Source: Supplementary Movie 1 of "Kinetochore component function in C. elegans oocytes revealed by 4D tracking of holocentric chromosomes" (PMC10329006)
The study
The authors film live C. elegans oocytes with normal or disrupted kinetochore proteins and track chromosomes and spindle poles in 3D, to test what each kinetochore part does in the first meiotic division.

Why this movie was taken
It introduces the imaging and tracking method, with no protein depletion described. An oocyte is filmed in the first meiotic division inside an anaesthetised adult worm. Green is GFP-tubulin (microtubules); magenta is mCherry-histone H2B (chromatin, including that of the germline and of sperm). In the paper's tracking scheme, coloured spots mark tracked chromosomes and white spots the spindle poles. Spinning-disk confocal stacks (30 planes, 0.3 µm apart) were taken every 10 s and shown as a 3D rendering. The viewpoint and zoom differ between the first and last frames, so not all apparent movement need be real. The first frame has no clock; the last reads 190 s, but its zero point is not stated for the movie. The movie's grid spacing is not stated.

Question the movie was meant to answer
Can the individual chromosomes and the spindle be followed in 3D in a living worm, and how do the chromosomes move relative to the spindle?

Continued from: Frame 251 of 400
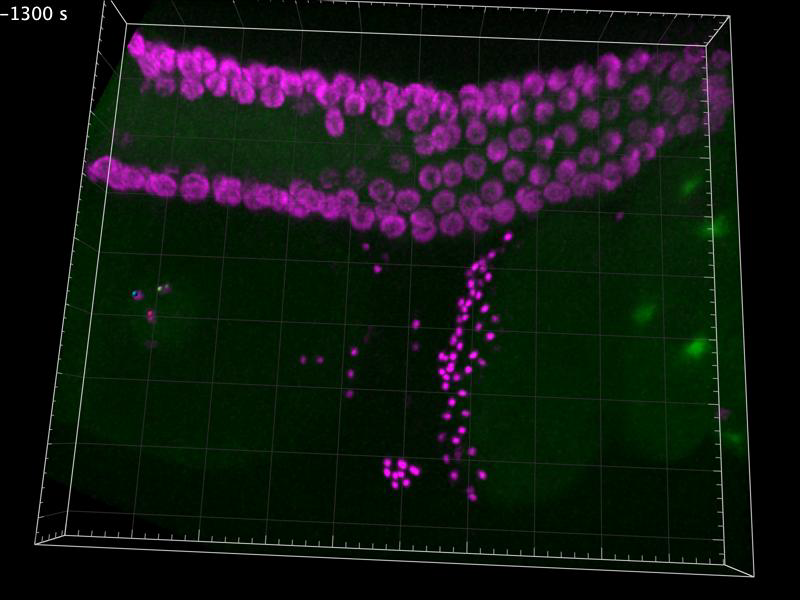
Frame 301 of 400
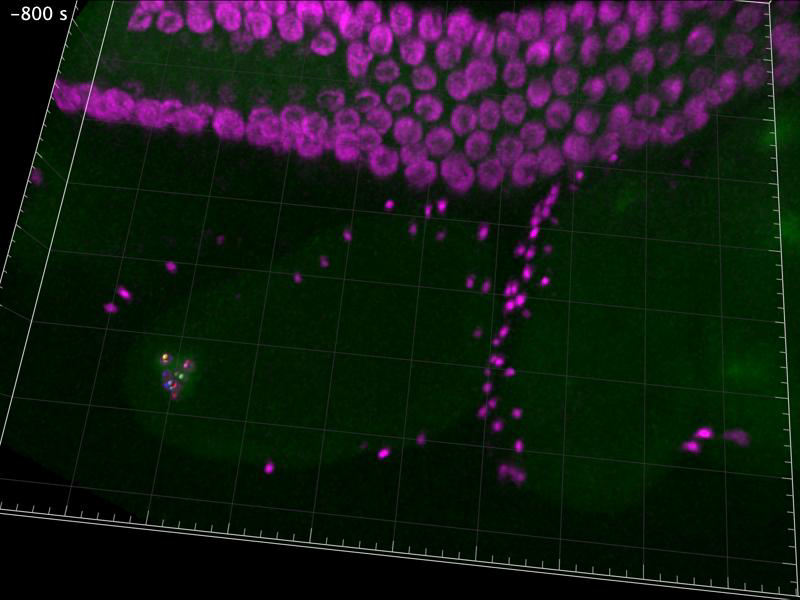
The oocyte has matured and ovulated. Its bivalents first draw together: they stay spread until about −1190 s, then gather to roughly half that spread by −1050 s. GFP-tubulin around them climbs in the same minutes, from about 1.4 to about twice the cytoplasmic level. This second rise, coming minutes after the smooth haze filled the nuclear space, probably marks microtubule assembly into an early acentrosomal array, with the bivalents pulled or confined inside it. The group stays compact as the zoom increases; two poles and a plate are not yet clear.

Ovulation then comes quickly. Around −1000 to −970 s the oocyte's leading edge skews, and its bivalents and nearby sperm smear, as if moving while the stack was scanned. By −880 s the oocyte is an ovoid among the sperm; their nearer band has dispersed, and sperm now line its margins. Sheath contraction probably pulled the spermatheca over it, making the sperm-poor gap most likely collapsed lumen. The chromosomes stay near the end farthest from the main sperm band; no sperm entry is resolved.

Beyond, the embryonic tubulin foci fade, through disassembly or a depth shift.

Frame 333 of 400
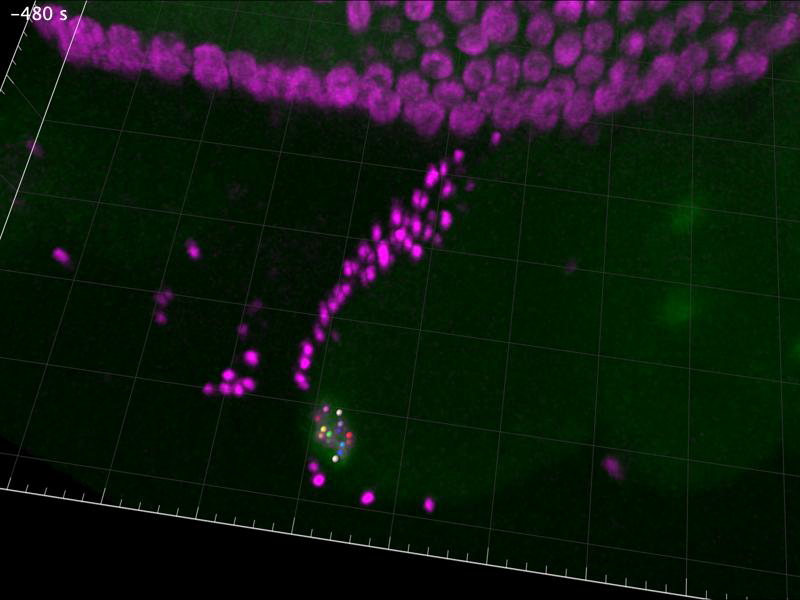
The fertilised egg leaves the spermatheca for the uterus and assembles a bipolar meiotic spindle. It still lies among the sperm at −750 s; by −690 s its bulk has passed beyond them. The spermatheca probably contracts behind it, because sperm converge from its sides into strands at its trailing end. By −480 s they form a dense curved band there, probably through wall collapse and sperm crawling back.

The bivalents stay together at this trailing end as tubulin gathers more strongly around them. Two pole spots are first marked at −500 s, near opposite ends of the chromosome group along an axis roughly parallel to the nearby egg margin, so microtubules have probably been sorted into two poles without centrosomes. The bivalents still fill the space between the poles, with one pair lying level with a pole, so alignment is incomplete.

A faint, compact H2B body lies deep in the egg, far from the spindle, from about −730 s onward. It stays there while the neighbouring sperm are swept back, so it is probably the fertilising sperm's chromatin. A brighter H2B body settles in the notch between this egg and the next, outside the egg. Farther on, a tubulin pair becomes clearer, probably centrosomes of an older embryo.

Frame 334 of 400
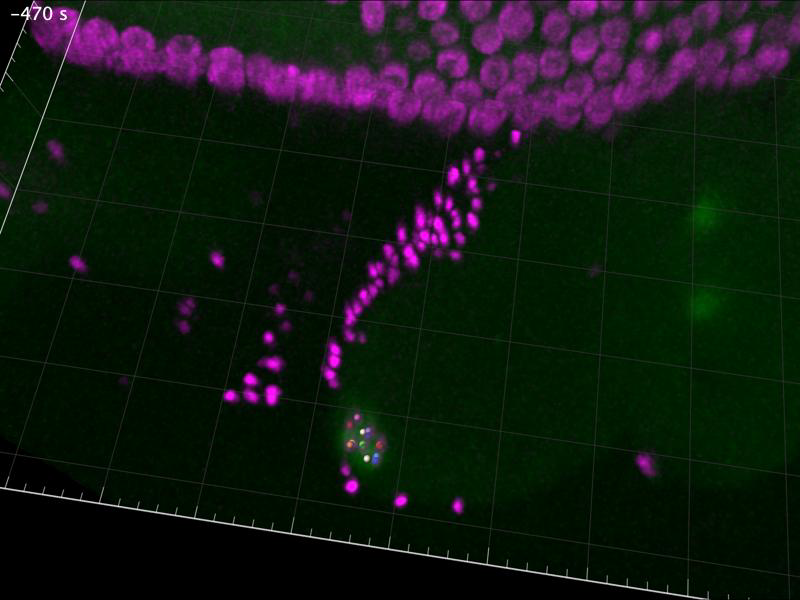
The fertilised egg is carried along with the gonad over these 10 s, while its young spindle changes configuration. Germline, sperm and embryonic tubulin foci all shift the same way, though unequally, so this is probably body or uterine movement, and the sperm coming into view near the band probably reflect a depth change.

Within the spindle, the two pole spots come much closer in projection, to about 60% of their separation 10 s before, but the H2B group and surrounding GFP-tubulin keep about the same extent. Chromosome spots form six colour-matched pairs, supporting two tracked homologues per bivalent, and two pairs now nearly overlap. Poles and some bivalents have therefore probably tilted toward the line of sight, although real pole shortening or uncertain tracking of poles in diffuse tubulin remain possible.

At least one bivalent now projects beyond the poles: this is an early, loosely bipolar spindle, with bivalents still unaligned.

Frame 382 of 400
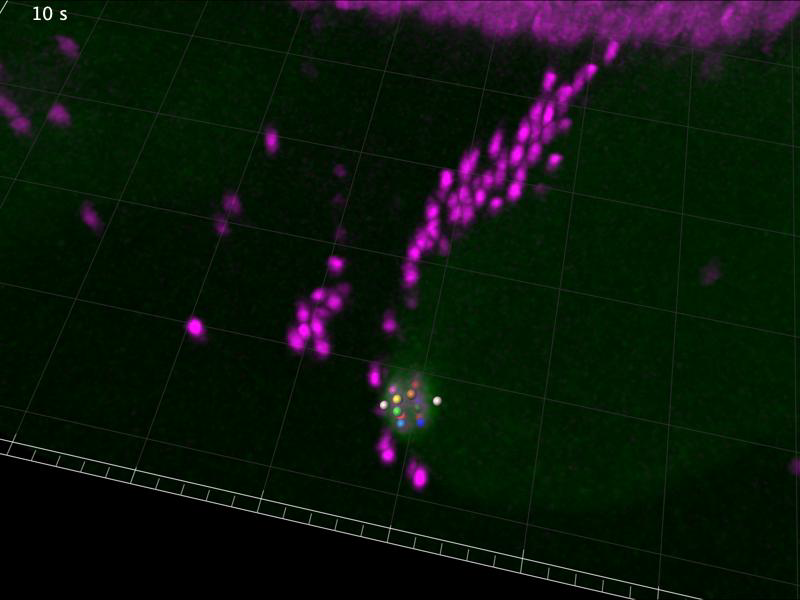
The fertilised egg completes a metaphase-like spindle, then turns and shortens it as anaphase I nears. The pole spots reopen by −450 s, so the close approach at −470 s was brief tilt or tracking error. By −310 s the poles lie farthest apart along the egg margin, with bivalents gathered midway and GFP-tubulin around them.

From about −180 s the pole axis swings, and at −110 s the pole spots are closest in projection. There the bivalents form a ring around a tubulin-filled centre, with both partners of each bivalent together, as expected if the spindle is viewed nearly end-on. In other studies, each pair occupies its own channel among microtubule bundles, seen end-on in anaphase (PMC4481507). The axis then reopens across the margin, one pole outward and one inward, at about half its earlier length by 10 s, allowing for the rising zoom. The germline keeps its orientation, so the spindle itself rotates. In other studies APC activity triggers shortening and dynein drives rotation, placing one chromosome set for the polar body.

Only from about −10 s do partners lie in opposite rows facing the two poles, as expected of bi-oriented homologues. Zero may mark anaphase onset, but segregation is not yet clear. Spindle tubulin dims by about a fifth between −40 and −10 s, consistent with pole microtubules disassembling.

Farther on, the older embryo's tubulin pair brightens with H2B between, probably a mitotic spindle.

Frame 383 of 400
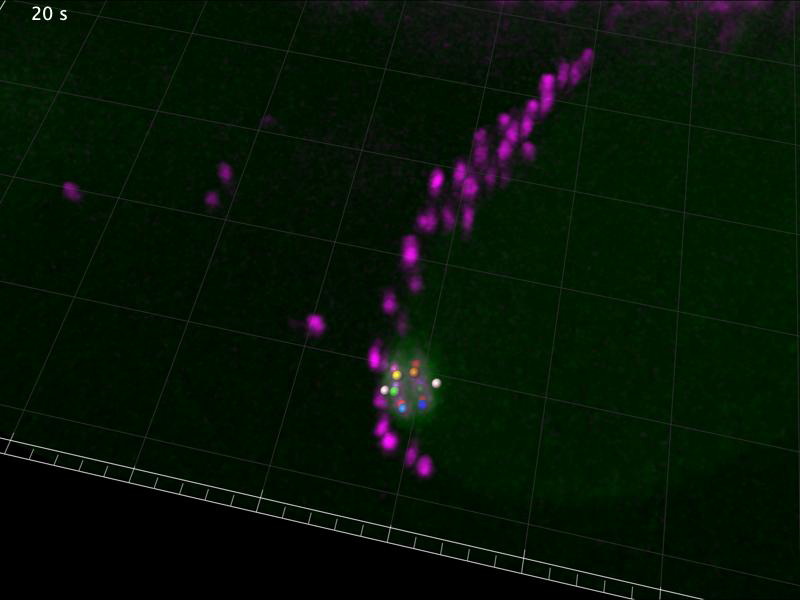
The fertilised egg's spindle is probably at the metaphase–anaphase I transition, but the main change over these 10 s is a shift in the depth being imaged. Most germline nuclei fade, the side cluster of sperm drops to a single nucleus, and the main sperm band thins. Sperm can't crawl away together that fast, so residual body movement or uterine contraction probably shifted the tissue through the slice.

The spindle survives this shift intact. Its poles keep about the same separation and still point across the egg margin, one outward and one inward, so rotation has largely paused or finished. The homologue spots remain in two rows facing the poles, with a somewhat clearer gap, but the rows have barely separated, so segregation is at most just beginning.

GFP-tubulin around the chromosomes stays about as bright as 10 s before despite the new depth, so its earlier dimming was probably not just a depth effect.

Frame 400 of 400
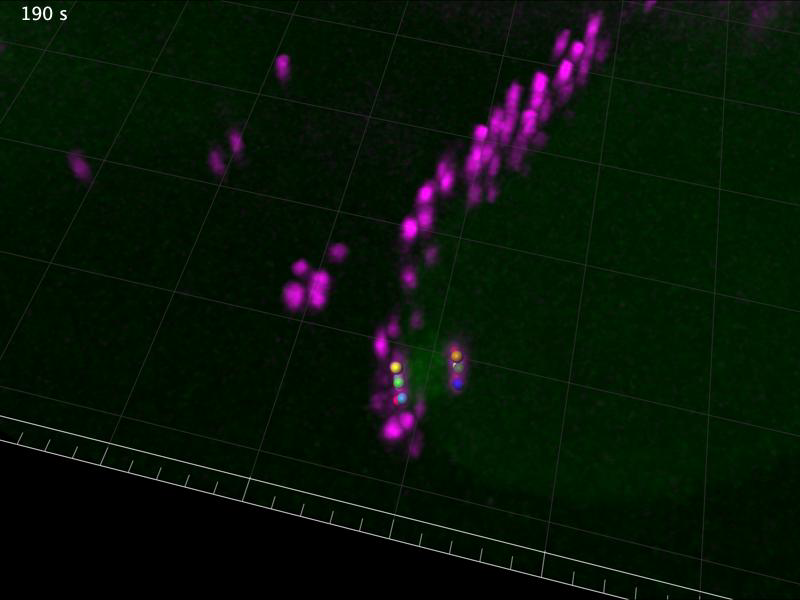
The fertilised egg now carries out the homologue separation of anaphase I. The two chromosome rows are already widening by about 30 s and part steadily, ending roughly three times as far apart in projection, with the homologous partners of each bivalent on opposite sides, so zero probably does mark anaphase onset.

Two processes seem to act in turn. By 80 s the poles have moved in while the chromosomes moved out to meet them, as in anaphase A on a shrinking spindle. The chromosomes then keep separating with the poles at their level, and GFP-tubulin concentrates between the sets, as in anaphase B. Other studies disagree on whether microtubules between the sets push them apart or chromosomes travel along lateral bundles (PMC4481507). That tubulin fades by 190 s, when the pole spots are mostly hidden among the chromosome spots.

The outer set, probably bound for the first polar body, stays near the margin; relative to the sperm lining that margin, the inner set makes most of the movement. No extrusion is visible. The faint H2B body deep in the egg, probably sperm chromatin, is back in view by 40 s and fades again. Side sperm return gradually, probably through depth drift.

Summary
Sperm signals make an oocyte mature, ovulate and divide meiotically while its spindle forms without centrosomes. The early frames, before the clock appears, turn what is probably one frozen volume: about six bivalents lie scattered in an unovulated oocyte beside the sperm store, with pachytene-like germline nuclei around a shared core.

Time runs from −1810 s. The free H2B haze in the oocyte nucleus is almost gone by about −1500 s, while GFP-tubulin, at first slightly below the cytoplasm there, rises to about 1.3 times it by −1400 s, as expected at envelope breakdown. The bivalents stay scattered until about −1190 s, then form a tight group by −1050 s as tubulin around them reaches about twice the cytoplasm. The oocyte enters the spermatheca around −1000 to −880 s and has largely left it by −690 s. Two poles are tracked from −500 s; by −310 s they are far apart, with bivalents midway. The spindle then turns through a nearly end-on view at −110 s and, shortened to about half, points across the egg margin by 10 s.

Homologues are parting by about 30 s. At first chromosomes and poles converge; then tubulin concentrates between the separating sets and fades by 190 s. Polar body extrusion is not seen.

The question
The movie clearly shows that chromosomes can be followed in a living worm: colour-matched spots stay with the bivalents through ovulation, tissue shifts and segregation (frames 1, 301, 382, 400). It answers the spindle part only partly. Poles are tracked from −500 s, jump together briefly at −470 s (frame 334), probably through tilt or uncertain marking, and are mostly hidden among the chromosome spots at 190 s.

Relative to the spindle, bivalents start loosely spread and gather midway by −310 s. Near end-on, at −110 s (frame 370), they form a ring around a tubulin-filled centre with both partners of each bivalent together; the partners lie in opposite rows facing the poles only from about −10 s. They then part, first toward approaching poles and later with the poles at their level. Distances are projected, with changing view and zoom and unstated scale, so speeds and true pole shortening remain unmeasured here.

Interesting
First, tubulin fills the nuclear space several minutes before the bivalents cluster (−1400 against −1190 to −1050 s), and clustering coincides with a second tubulin rise. Opening of the nucleus alone therefore may not gather them; early microtubules probably do, though collapse of the nuclear space could too. I'm fairly sure of the order, unsure of the cause. In other work, tubulin still concentrated in the nucleus without microtubules, and chromosomes were dispersed after ovulation (PMC11222656). Filming a nuclear envelope marker, with acute microtubule depolymerisation before or after clustering, would separate these.

Second, in anaphase the inner chromosome set makes most of the movement while the outer set stays near the margin, judged against sperm lining that margin. The cortex may anchor or block the outer set, so midzone pushing moves the inner one. I'm moderately sure, since sperm are an imperfect reference. Tracking both sets against a membrane marker, then cutting the midzone or removing cortical dynein, would test it.

Third, sperm are displaced as the oocyte enters and form a dense band behind the egg by −480 s. Spermathecal contraction could sweep them back, or they could crawl. I'm fairly sure they regather, unsure how. Imaging spermathecal actin with labelled sperm, in normal and motility-defective sperm, would distinguish these.

